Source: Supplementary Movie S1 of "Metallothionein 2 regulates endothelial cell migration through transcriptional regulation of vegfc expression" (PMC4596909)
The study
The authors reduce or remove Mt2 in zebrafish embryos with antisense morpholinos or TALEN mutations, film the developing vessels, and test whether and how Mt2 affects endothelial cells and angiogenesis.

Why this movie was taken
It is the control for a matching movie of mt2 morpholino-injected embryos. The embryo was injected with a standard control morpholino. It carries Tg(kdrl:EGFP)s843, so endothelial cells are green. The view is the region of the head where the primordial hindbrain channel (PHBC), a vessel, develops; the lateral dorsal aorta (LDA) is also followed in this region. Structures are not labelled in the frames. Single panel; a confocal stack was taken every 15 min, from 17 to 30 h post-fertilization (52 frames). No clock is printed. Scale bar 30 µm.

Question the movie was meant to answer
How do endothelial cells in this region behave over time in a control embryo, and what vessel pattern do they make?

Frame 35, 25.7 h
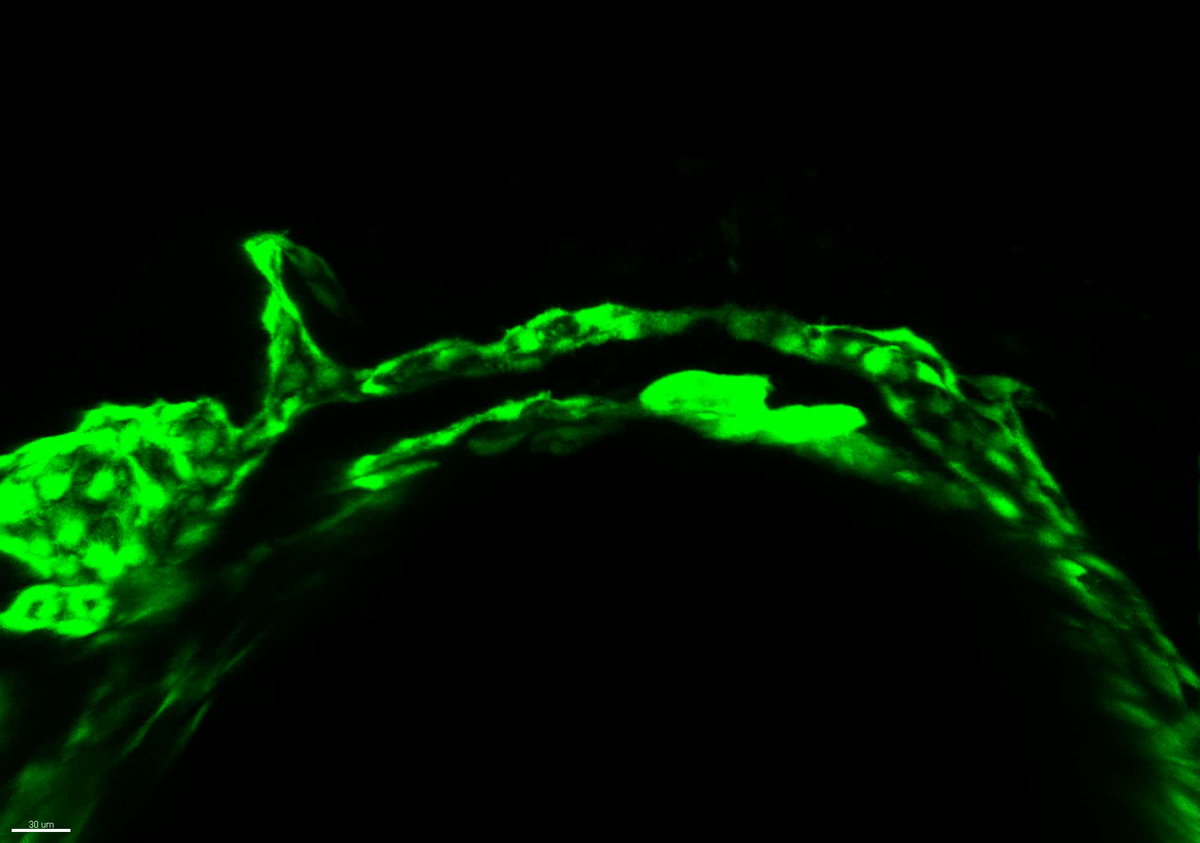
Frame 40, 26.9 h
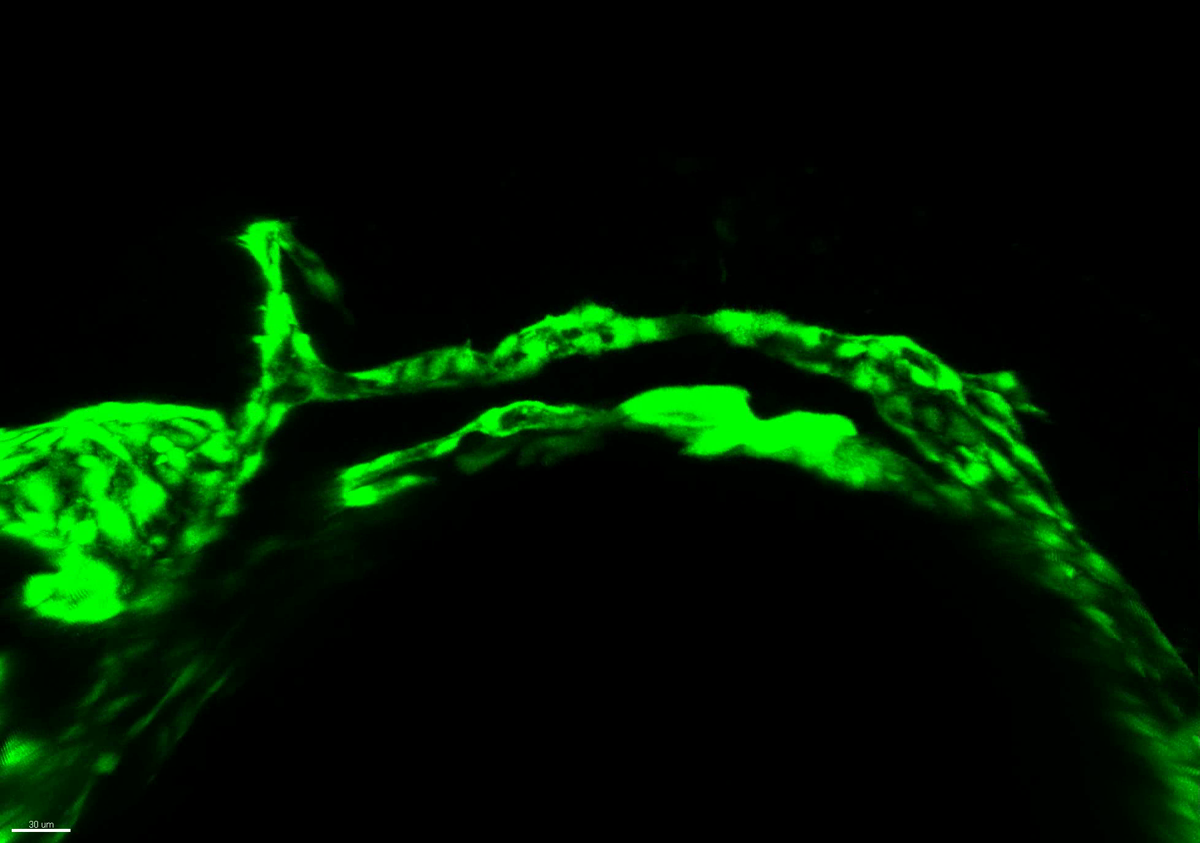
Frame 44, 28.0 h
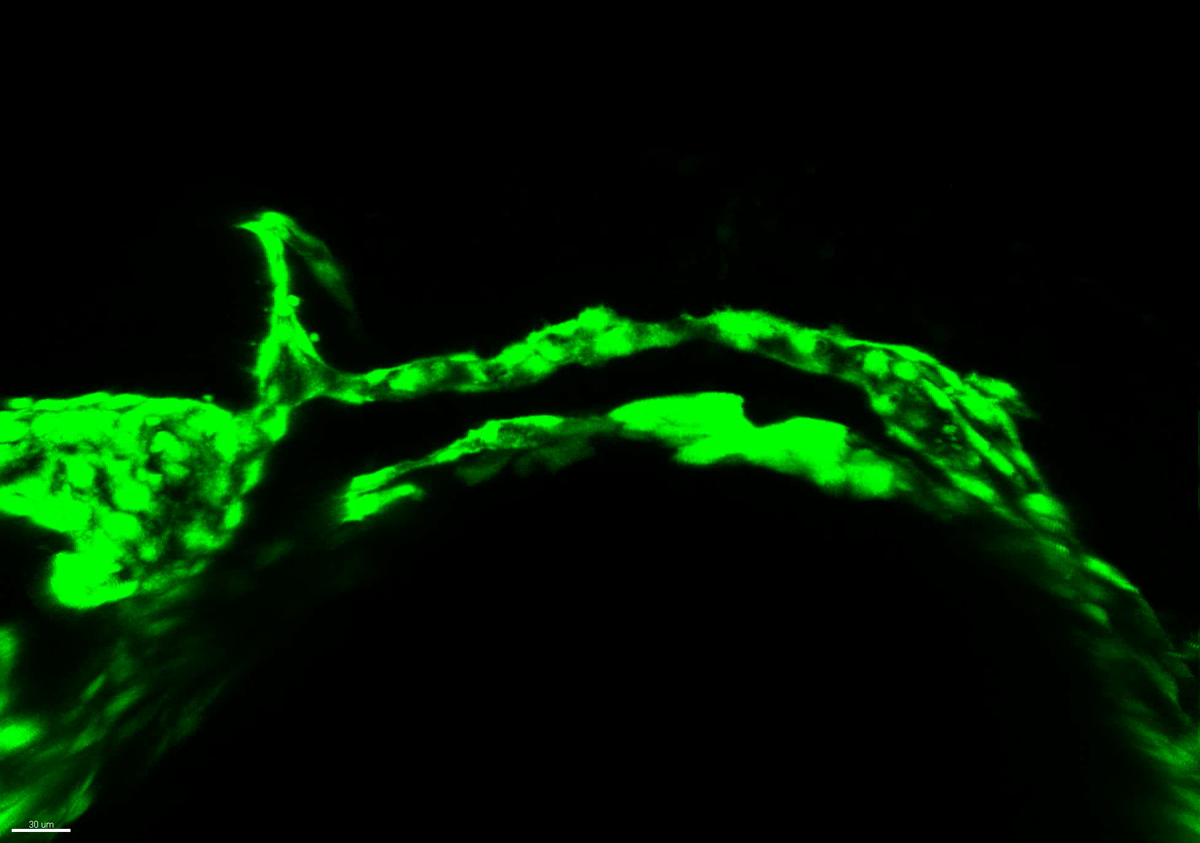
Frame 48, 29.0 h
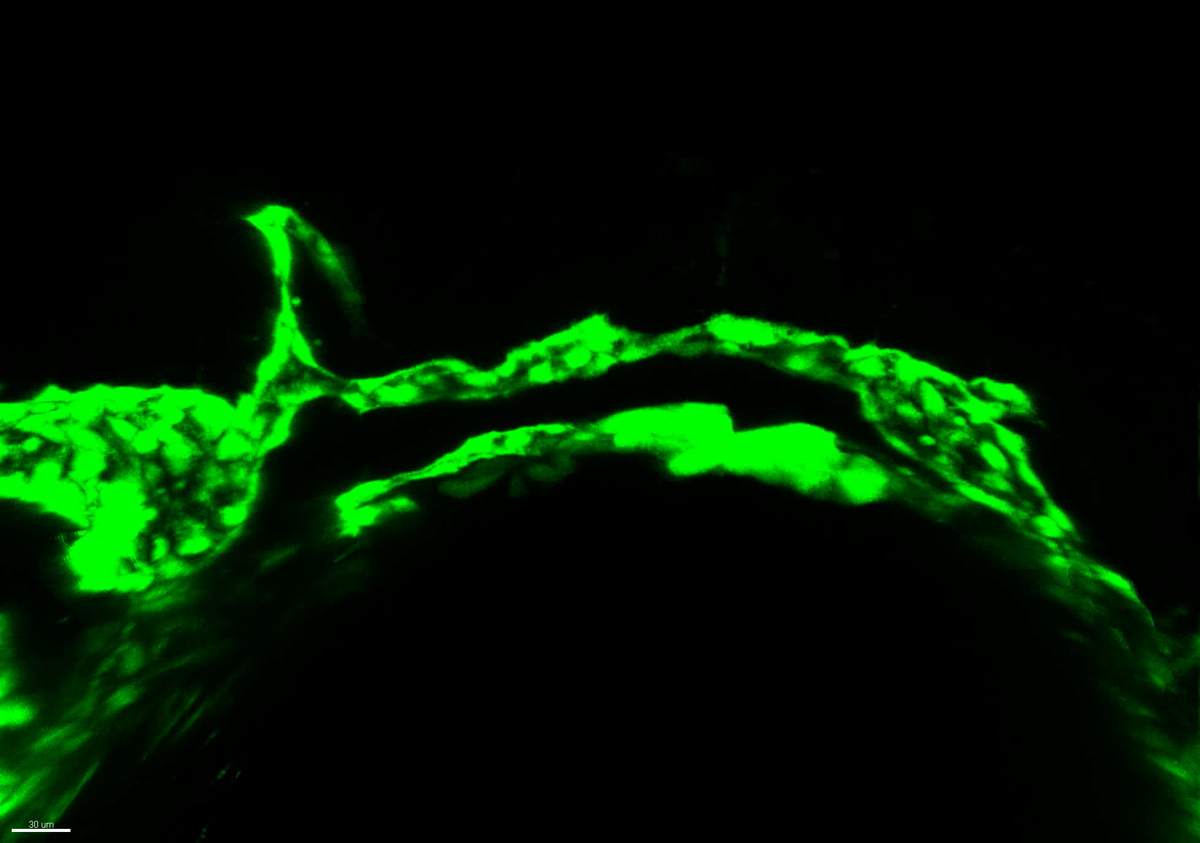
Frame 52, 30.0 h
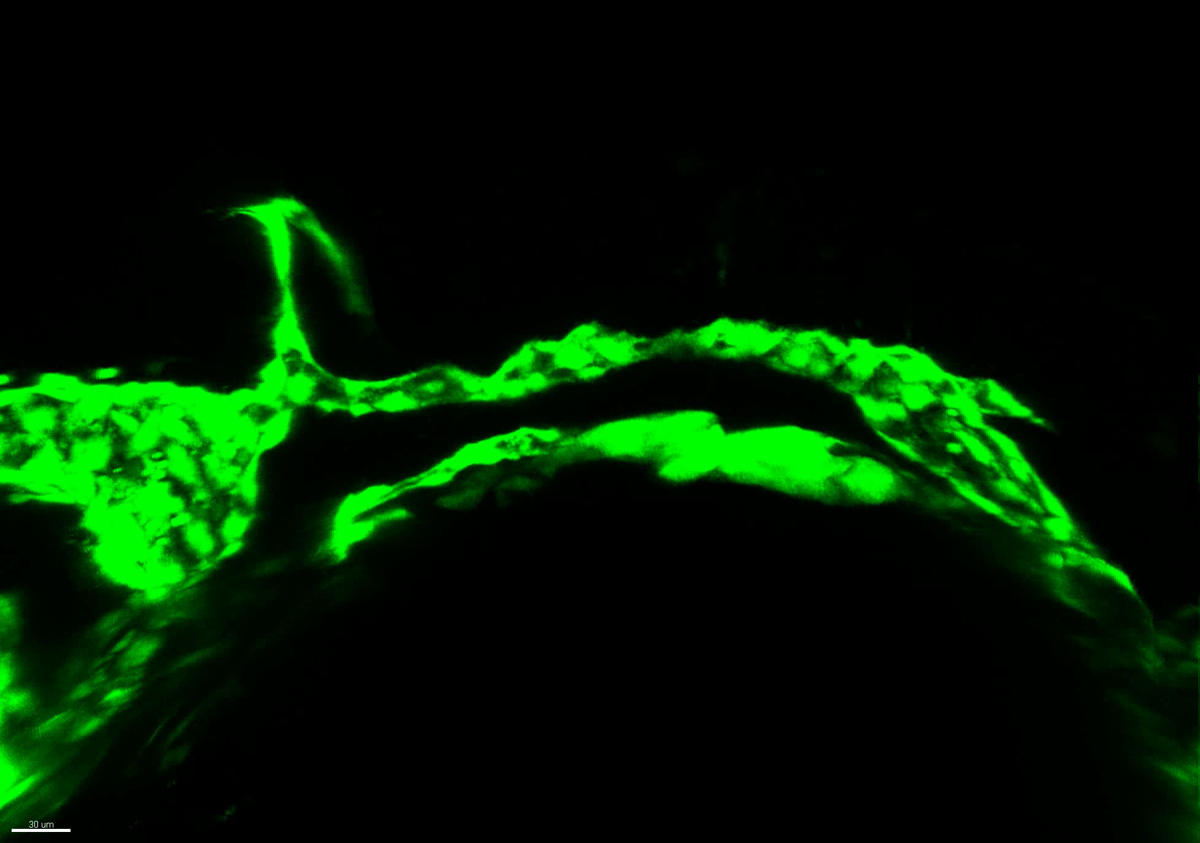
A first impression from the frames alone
Long-lived round beads beside a thinning vessel, some apparently detached. Seen: from 27.2 h round EGFP-positive dots, roughly 4-5 µm across, sit beside the upright strand. From about 28.0 to 29.0 h two or three keep similar positions, and at least one looks separated from the wall by a dark gap. They become few by 29.2 h. Over the same period the strand narrows and loses its side spikes. Established: ordinary blebs usually last a minute or so, and filopodial tips normally move on within minutes. Persistence over several 15 min frames fits neither well. Spherical endothelial protrusions (kugeln) are described on zebrafish brain vessels, mainly at larval stages. Inference: these could be early kugeln-like bodies, or beads left on retraction fibres (migrasome-like) as the strand narrows. The notes offered filopodial tips or blebs only.

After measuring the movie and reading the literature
Young vessel leaves fading beads beside it
In one control zebrafish embryo, a young head vessel put out round fluorescent lumps as it thinned, and at least one was left behind as a small bead that faded in place over about two hours; whether the beads were truly cut off, and why, is untested.

What cannot be tested comes first. The movie has one colour, one embryo and 15 min steps. It cannot show whether a thread still joins a bead to its cell, whether the bead is sealed, or whether the cell is alive.

What is seen is clear. The upright strand above the anterior cluster (presumed MCeV) swells and shows round lumps from frame 37, then short spikes, then beads on both sides from frame 41. I followed five tracks. All five end much dimmer than they began; four last seven frames or more, though one of these jumps and may be two objects. A neighbouring cell brightens overall, so bleaching is not the reason. The narrowest part of the strand goes from about 8 to about 4 µm, unevenly.

Separation is weaker than the first reading suggests. Tested in every direction, four of five beads show a gap in at least one frame, but only bead A keeps it for about an hour; B is borderline and its gap closes again, and E never shows one in eight frames. Bead A is the strong case: it stays within about 3 µm, dims at every step from 255 to 22, and the strand wall withdraws from it, from 4 to nearly 13 µm. That is what a body left behind would do. B and C each brighten once, which renewed or attached blebs could explain. The filopodial tuft at the strand tip also keeps a similar sideways position across many frames, so persistence alone is not diagnostic.

My best reading is that cytoplasm-filled ends of a withdrawing endothelial cell were left beside the strand and lost EGFP (40%). Death or partial death of a strand cell is close behind (30%): blebbing and apoptotic bodies are known at pruning zebrafish head vessels (PMC6031709; PMC3795766), and the order of swelling, lumps, beads and reduced area fits. Attached or renewed protrusions take 20%. Kugeln are unlikely because they lack cytoplasm; migrasomes would need markers.

The morphant movie shows no such lasting bead (0 of 1), but its strand is broader and dimmer, so this says nothing about Mt2. The paper does not mention the beads, and Fig. 1e skips their time window. Other figures show the strand in other embryos without obvious beads, mostly at 24 hpf.

This is a real, modest observation in one embryo. A nuclear plus membrane reporter filmed every 10-30 s would separate the readings.

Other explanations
1. Death or partial death of one strand cell, with blebs and then apoptotic bodies (about 30%). For: swelling and lumps (frames 37-40), beads, then less area; documented in head-vessel pruning. Against: no cell body breaks up, the strand persists at 30 h, documented cases are older. No nuclear or death marker: not excluded.

2. Blebs or filopodial tips still attached or renewed (about 20%; best rival for E and possible for B and C). For: E has no gap in 0 of 8 frames; spikes exist nearby; the filopodial tuft at the strand tip stays at similar x (234-241 px) in frames 36-48 while rising with the tip, so a similar place across 15 min frames is not special by itself. Against: it does not predict the steady fading of A as the wall withdraws.

3. Migrasomes on retraction fibres (about 5%, a special case of the best explanation): no fibre resolved and no marker; lumps are large at the start.

4. Kugeln (about 3%): reported to lack cytoplasm, while these are filled with EGFP, which is cytoplasmic in this line (established knowledge).

5. Imaging artefact (about 2%): several beads over many frames, well above background; no duplicated frames.

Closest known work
Nearest: PMC6031709 (passages read). kdrl:EGFP endothelial cells bleb and form apoptotic bodies at thinning brain vessels, in 8 of 55 prunings at 3-3.5 dpf. Same: reporter, head vessel, round fragments, fading after engulfment. Differs: much older, and the vessel disappears. Left as possibly new: earlier age (26-30 h), a strand that persists, and a bead fading in place; that the cell is alive is not shown.

PMC3795766 (passages read): endothelial death with nuclear fragmentation in eye-vessel pruning, 36-48 hpf.

PMC7603353 (passages read): Marcksl1 overexpression gives basal endothelial blebs, 27 of 100 persistent; not observed in wild type. Differs: overexpression, lumen and flow driven, attached.

PMC10110397 (passages read; Kugler 2019 cited there, not opened): kugeln, without cytoplasm; 52-100 hpf in this study.

PMC8384253 (passages read): circulating endothelial vesicles with little cytoplasmic GFP.

PMC11081009, PMC9023195 (search openings only): migrasomes on retraction fibres may release content.

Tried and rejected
Global bleaching: rejected by a neighbouring cell that brightens overall, though not smoothly. Duplicated frames: none. Kugeln: disfavoured. Whole-field bead census: unusable, it fires on vessel texture; a strand-only version misses beads touching the wall and gives false hits inside the S2 strand. Attached-spike control for the gap test: mostly failed, because the chosen points fell at the edge of the analysis window, so the gap test has no good control on filopodia; its internal control is that early, visibly attached beads score 0.97-1.0 (A frames 40-42, E frames 44-47). Strand break at frame 49: only a dim spot (131), continuous again at frame 50.

